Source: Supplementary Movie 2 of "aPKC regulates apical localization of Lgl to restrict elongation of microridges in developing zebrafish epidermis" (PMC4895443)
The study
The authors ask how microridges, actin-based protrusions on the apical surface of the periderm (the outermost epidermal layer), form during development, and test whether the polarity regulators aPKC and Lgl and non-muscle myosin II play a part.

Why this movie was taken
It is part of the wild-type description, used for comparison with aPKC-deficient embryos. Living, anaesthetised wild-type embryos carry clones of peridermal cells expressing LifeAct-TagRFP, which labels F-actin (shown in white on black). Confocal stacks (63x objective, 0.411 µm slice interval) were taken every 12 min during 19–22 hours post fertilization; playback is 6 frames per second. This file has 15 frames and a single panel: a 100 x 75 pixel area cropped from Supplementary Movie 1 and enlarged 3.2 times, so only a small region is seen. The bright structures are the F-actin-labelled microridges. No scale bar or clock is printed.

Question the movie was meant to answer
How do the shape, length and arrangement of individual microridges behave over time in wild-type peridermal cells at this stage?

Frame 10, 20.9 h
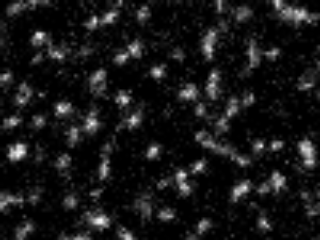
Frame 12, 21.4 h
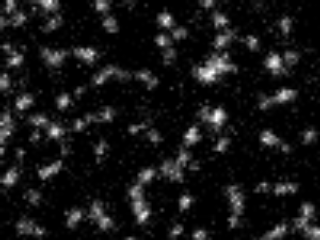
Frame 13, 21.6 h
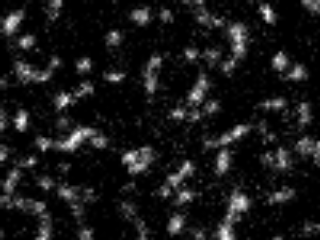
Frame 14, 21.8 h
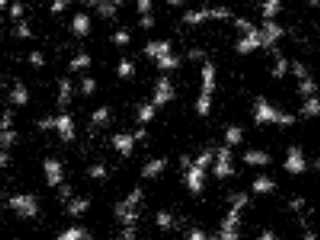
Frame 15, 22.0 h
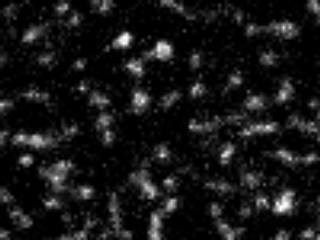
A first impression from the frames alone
One ridge site may outlive its neighbours, from a small punctum to a rod still present at least 24 min later. Seen: a steep rod occupies nearly the same cortex at 21.4, 21.6 and 21.8 h, while most surrounding forms are rebuilt. At 21.6 h it carries a bright head, and by 21.8 h it is dimmer. A small punctum lies near this site at 21.1 h, and an oppositely slanted rod lies nearby at 22.0 h. The notes credit only the 21.6-21.8 h interval. Inference: a few ridges may be stabilised or anchored in an otherwise labile population, and the punctum could be a precursor. Coincident replacement at one site would look the same at this sampling.

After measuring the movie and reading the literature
One short skin-cell ridge persists about 24 minutes
In a young fish skin cell whose surface ridges are mostly replaced within about 12 minutes, one ridge-shaped spot stays occupied for three frames (24 minutes), but images this far apart cannot prove that it is the same ridge or a special one.

Not tested, and it matters most: whether the rod at 21.4, 21.6 and 21.8 h is one ridge. This cell was imaged every 12 min and no anchor was labelled.

What is seen: wild-type periderm at 19-22 h carries short actin ridges and dots that mostly change between frames (correlation 0.09 at 12 min, near zero by 36 min). One steep rod near the lower edge occupies the same place for three frames. It grows from 44 to at least 61 px, tilts by 26 degrees, brightens at one end and dims. It is 1 chain among 94 rods, and displaced controls give 0.02-0.12. As a whole-movie maximum it exceeds the shuffle limit (0.651 against 0.626, P = 0.024). Drift is negligible. The dot at 21.1 h and the rod at 22.0 h are not better than ordinary matches (80th and 62nd percentiles). So three frames hold, not five.

I then ran the missing identity test in other cells. In 30 s wild-type movies, rods matched 12 min apart by the same rule were joined continuously in 14 of 22 cases (S10) and 195 of 246 (S9); the rest were other ridges or tracking breaks. One continuous ridge is therefore the likelier reading here, about 55%, with replacement at the same place at about 28%.

Is it a special, stabilised ridge? The results disagree. For: the parent cell gave 4 two-step chains against 1.5 expected (P = 0.07), or 7 against 3.8 (P = 0.09). In S9, linked rods linked again in 45 of 155 cases against an 11% base rate. Against: with a slightly different threshold the parent cell gave 2 against 1.5, S10 gave 0 of 10, and the S9 cases come from only 10 sites, largely beside a dense border. One clean isolated rod in S9 does stay visible for about 36 min. Length did not predict survival in the parent cell (14/352 long, 17/353 short). A subset is allowed, not shown.

The paper says ridges do not lengthen effectively before 27 h and later grow by fusion; Figs 1g and 4a, the supplement text and the passages read give no ridge lifetime. The nearest opened paper, PMC7535935, shows that ridges at 24 h are less stable than keratin-filled ones at 48 h. What remains is one long-lasting site in one cell: a minor case of known ridge dynamics. Deciding test: 30 s imaging with periplakin labelled, asking whether survival depends on scaffold at the site.

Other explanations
1) A different ridge forms or merges at the same place in at least one step, about 28%. For: 8/22 and 51/246 non-continuous matches at 30 s; tilt and centroid change at 12->13. Against: shift nulls, which exclude unrelated coincidence but not re-seeding from remnants; most matched links were continuous, though merged clusters can inflate that.
2) A distinct stabilised or anchored subset, about 12%. For: chains in S1 exceed equal survival (4 vs 1.5, P = 0.07; 7 vs 3.8, P = 0.09); in S9, linked rods link again in 45 of 155 cases against an 11% base rate, 38 of 81 against 10% in the inner area; one isolated S9 rod is visible for about 36 min. Against: with a slightly different threshold S1 gives 2 vs 1.5; S10 gives 0 of 10; in S9 the 45 are overlapping starts at only 10 sites, the inner 38 at 5 sites with 32 at 2 sites next to the dense left border; this site was chosen after viewing and is replaced by 22.0 h.
3) Drift, projection, saturation or duplicated frames, about 5%. Against: checks. Focus can still affect brightness.
4) Frame 11 punctum as precursor: no better than an ordinary place; cannot tell.

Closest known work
Nearest: PMC7535935 (opened): ridges at 24 hpf change faster than keratin-containing ridges at 48 hpf over 5 min movies; at 19 hpf keratin is not in pegs while periplakin already forms longer, more continuous structures than actin. Same: young ridges are labile, stability varies. Differs: compares ages and genotypes. Left as new: only a single-site persistence of about 24 min within one 21-22 hpf wild-type cell.
PMC4309568 (opened): at 2.5 dpf ridges bend, merge and break while the pattern is kept, with actin turnover in minutes. Differs: mature ridges.
PMC10238495 (opened): tracks ridges for 11-32 min with moving bright actin clusters, resembling the bright head at frame 13. Differs: ridge segmentation and flow, not site survival at this stage.
PMC6704121 (opened): ridges begin as actin puncta needing Arp2/3. Differs: no site tracking in the passages read.
van Loon et al. 2020 (peg coalescence) was not found in the search; known here only as cited in PMC7535935.

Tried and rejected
Drift as cause: rejected. Pure chance overlap: disfavoured. First S1 chain count (24, 17) rejected because it followed the yellow box and cell edge; redone with both masked. Punctum as precursor and frame 15 rod as continuation: not better than ordinary places. Length or brightness as predictor of S1 survival: weak (long 14/352, short 17/353; bright 19/352, dim 12/353), so my earlier idea that longer rods explain the excess is not supported; brightness at most slightly. S9 chain excess not accepted as proof: concentrated in few sites near a dense border. S10 sampled at 12 min gave no three-frame chain and its window statistic was borderline at P 0.02-0.12. S6 whole-frame correlation of 0.65 was not checked for overlay or background and is not used. Positive controls: 361 rod pairs against 8 by chance in S10 at 30 s; window statistic 0.94 vs 0.55 at 27-30 h.

